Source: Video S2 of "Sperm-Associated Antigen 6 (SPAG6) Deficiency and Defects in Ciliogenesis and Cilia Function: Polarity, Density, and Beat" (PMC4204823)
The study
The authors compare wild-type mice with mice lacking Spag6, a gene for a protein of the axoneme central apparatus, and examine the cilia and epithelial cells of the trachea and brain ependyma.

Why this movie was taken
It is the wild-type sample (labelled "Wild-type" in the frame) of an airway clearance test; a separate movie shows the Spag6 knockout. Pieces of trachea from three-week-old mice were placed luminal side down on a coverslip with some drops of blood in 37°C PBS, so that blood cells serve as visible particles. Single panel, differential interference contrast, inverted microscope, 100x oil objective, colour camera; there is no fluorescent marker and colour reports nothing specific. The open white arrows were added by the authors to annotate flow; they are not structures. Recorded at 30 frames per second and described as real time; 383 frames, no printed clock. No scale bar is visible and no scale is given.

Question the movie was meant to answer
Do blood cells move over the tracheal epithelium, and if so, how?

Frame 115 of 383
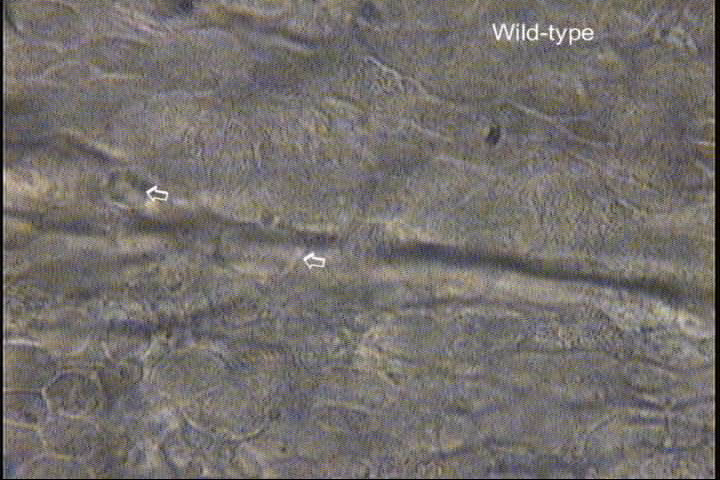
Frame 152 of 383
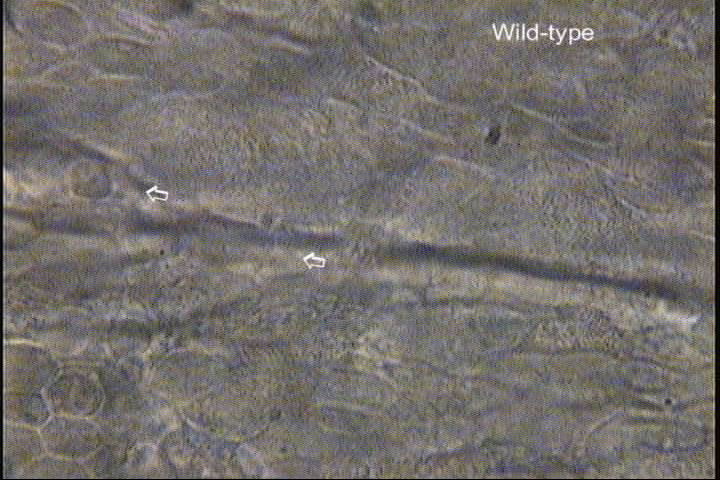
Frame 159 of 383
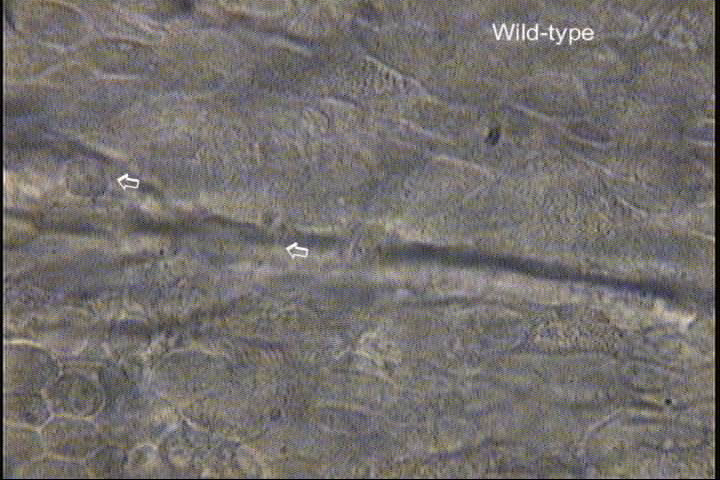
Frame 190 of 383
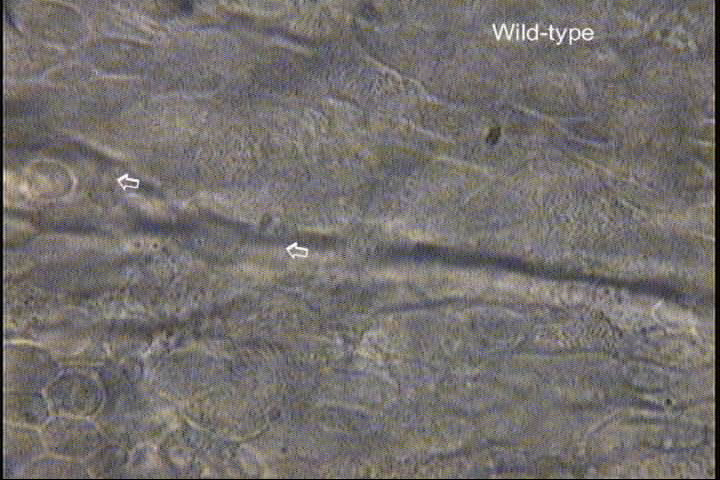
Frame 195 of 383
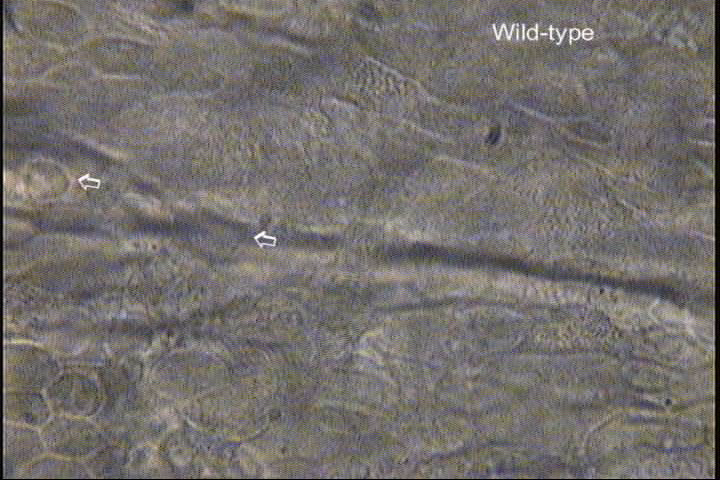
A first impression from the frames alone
Cargo surges and nearly parks while the ciliary rhythm hardly changes. Seen: bodies at separate sites speed up together around frames 100-125 and 160-195. After about frame 210 all but the first cell slow several-fold. The ripples beside the fold repeat at about 5.3-5.5 per second, falling only to about 5 late on. Established: at low Reynolds number, steady ciliary pumping with fixed stroke and geometry should give roughly steady flow. Inference: something other than beat frequency sets transport on a one-second scale. Candidates are gap depth under the coverslip, the larger body acting as a movable plug, a change in stroke amplitude or direction, or bath flow. The shared timing of the surges argues against separate releases from drag.

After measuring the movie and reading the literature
Blood cells surge though cilia beat steadily
In one film of a mouse windpipe, blood cells moving along a fold sped up and slowed down severalfold within seconds while four of four clearly beating patches of cilia nearby kept an almost constant rhythm; the cause was not tested.

What could not be tested comes first. Arresting the cilia, tracing fluid outside the fold and filming the strokes inside it are needed to name a cause, and none is possible with this film. What follows describes one fold in one wild-type film.

Blood cells and other bodies travel leftwards along the fold unevenly. At the left end cargo creeps at about 0.1 px/frame, surges to about 1.8 at frames 116-119, falls to about 0.5 and surges again to 1.6 at 170-173. The first surge is clear at 2 of 5 sites along the fold and the second at 3 of 5. The far right has another (1.3 at frame 203) that the first cell does not share. Only 4 of 10 site pairs keep time with each other beyond chance shifts. After about frame 210 the far cargo slows several-fold, while the first cell speeds up to about 1.2 before leaving. The reader's description holds in outline, but "together" is only partly right.

The ciliary rhythm does not follow. In 4 of 4 strongly beating patches beat phase passes through the surges without a detectable step; the best stays at 5.50-5.66 Hz, two drift down slowly and one runs at about 7.4 Hz. Three other patches are too weak or unstable to judge. One strong patch does correlate with speed (r 0.67), but across only 0.1 Hz. Interlaced fields, read at 60 per second, exclude aliasing. Unbroken beat phase also excludes altered playback, including across two unexplained texture steps at frames 150 and 219. The tissue drifts at most about 3 px over the film.

So, for the patches measured, beat frequency does not set cargo speed here. My best guess is a crowded file of soft cells that sticks, jams and slips under steady drive (about 50%). Squeeze or bath flow (25%) and changed strokes of unseen cilia or gap height (20%) stay open. Evidence against a simple train: in the second surge the left end peaks 6-9 frames before the far right, yet mid-fold peaks last, so no orderly spread is shown. Shared timing does not exclude drag, because neighbours in a file push each other.

The source paper uses the film for direction only, and its figure plots directionality, which discards speed. Intermittent ciliary transport is already described for pig mucus bundles. What is left as new is small: the same irregularity for blood cells, over seconds, beside a measured steady beat, with 0 of 3 other movies able to repeat it.

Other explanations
1. Fluctuating bath or squeeze flow under the coverslip: about 25%. For: surge 2 at 3 of 5 sites within about 0.5 s; tissue slowly settling. Against: drift shows no pulse at the surges; the first cell accelerates while the rest slows. Not excluded: no free tracer outside the fold.

2. Change in stroke amplitude or direction, or local gap height, of cilia inside the fold: about 20%. For: 3 of 7 patches have unstable rhythm, and some amplitude-speed correlations are positive (0.56, 0.66). Against: visible amplitude changes 10-25% against 3- to 10-fold in speed, and signs disagree. Only in-focus tips were measured, so not excluded.

3. Editing, playback, dropped frames, stage jog, aliasing: under 3%. Against: unbroken beat phase, static tissue, field-resolved frequency. Texture steps at f150 and f219 stay unexplained.

4. Beat frequency driving the surges: under 3% for the four strong patches, despite r 0.67 in one of them over a 0.1 Hz span.

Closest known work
Nearest opened paper: PMC5596833 (passages read). Pig tracheal mucus bundles move "with varying speed and intermittently", slower than beads, with velocities varying along each bundle, attributed to anchoring on goblet-cell mucin. Same: irregular cilia-driven transport. Different: pig, mucus bundles, minutes. Left as new: blood cells in a mouse tracheal fold, over seconds, with beat rhythm measured in the same frames; one film.

PMC9060506 (passages read): microdisks in cystic fibrosis pigs advance and recoil on elastic strands. Same: interrupted transport. Different: centimetres, disease, backward jumps.

PMC10827508 (opening only): nasal polyps show decreased transport despite vigorous beating. Same: transport dissociated from beating. Different: between tissues, not over seconds.

PMC5510807 (passages read): bead velocity regressed on frequency, amplitude and other ciliary measures. Same: frequency is one of several factors tested. Different: fluid beads, nasal cells, no surges in the passages read.

PMC2654158 (passages read): serotonin raises frequency and particle speed together in mouse trachea. Different: population means after a drug.

PMC13345036: keyword search only, no matches.

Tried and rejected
Phase-correlation drift against a mid-film reference: biased to zero inside the reference interval, only the slow trend used. Block-matching flow maps: too coarse, slow blocks dominate. Template tracking of the first cell: locked onto the static fold. Unconstrained ridge trace: locked onto drawn arrows; replaced by a guided trace, whose guide points I chose by eye from the space-time plot. Mid-fold peak at f61: low match quality, not used. Spike at f263: drawn arrow moving. Ripple amplitude or frequency against speed: reported, not relied on, too few independent windows. Downstream-first propagation: claimed in my first draft, withdrawn as a finding because mid-fold order and the correlation lags contradict it. Knockout cargo as negative control: uninformative.

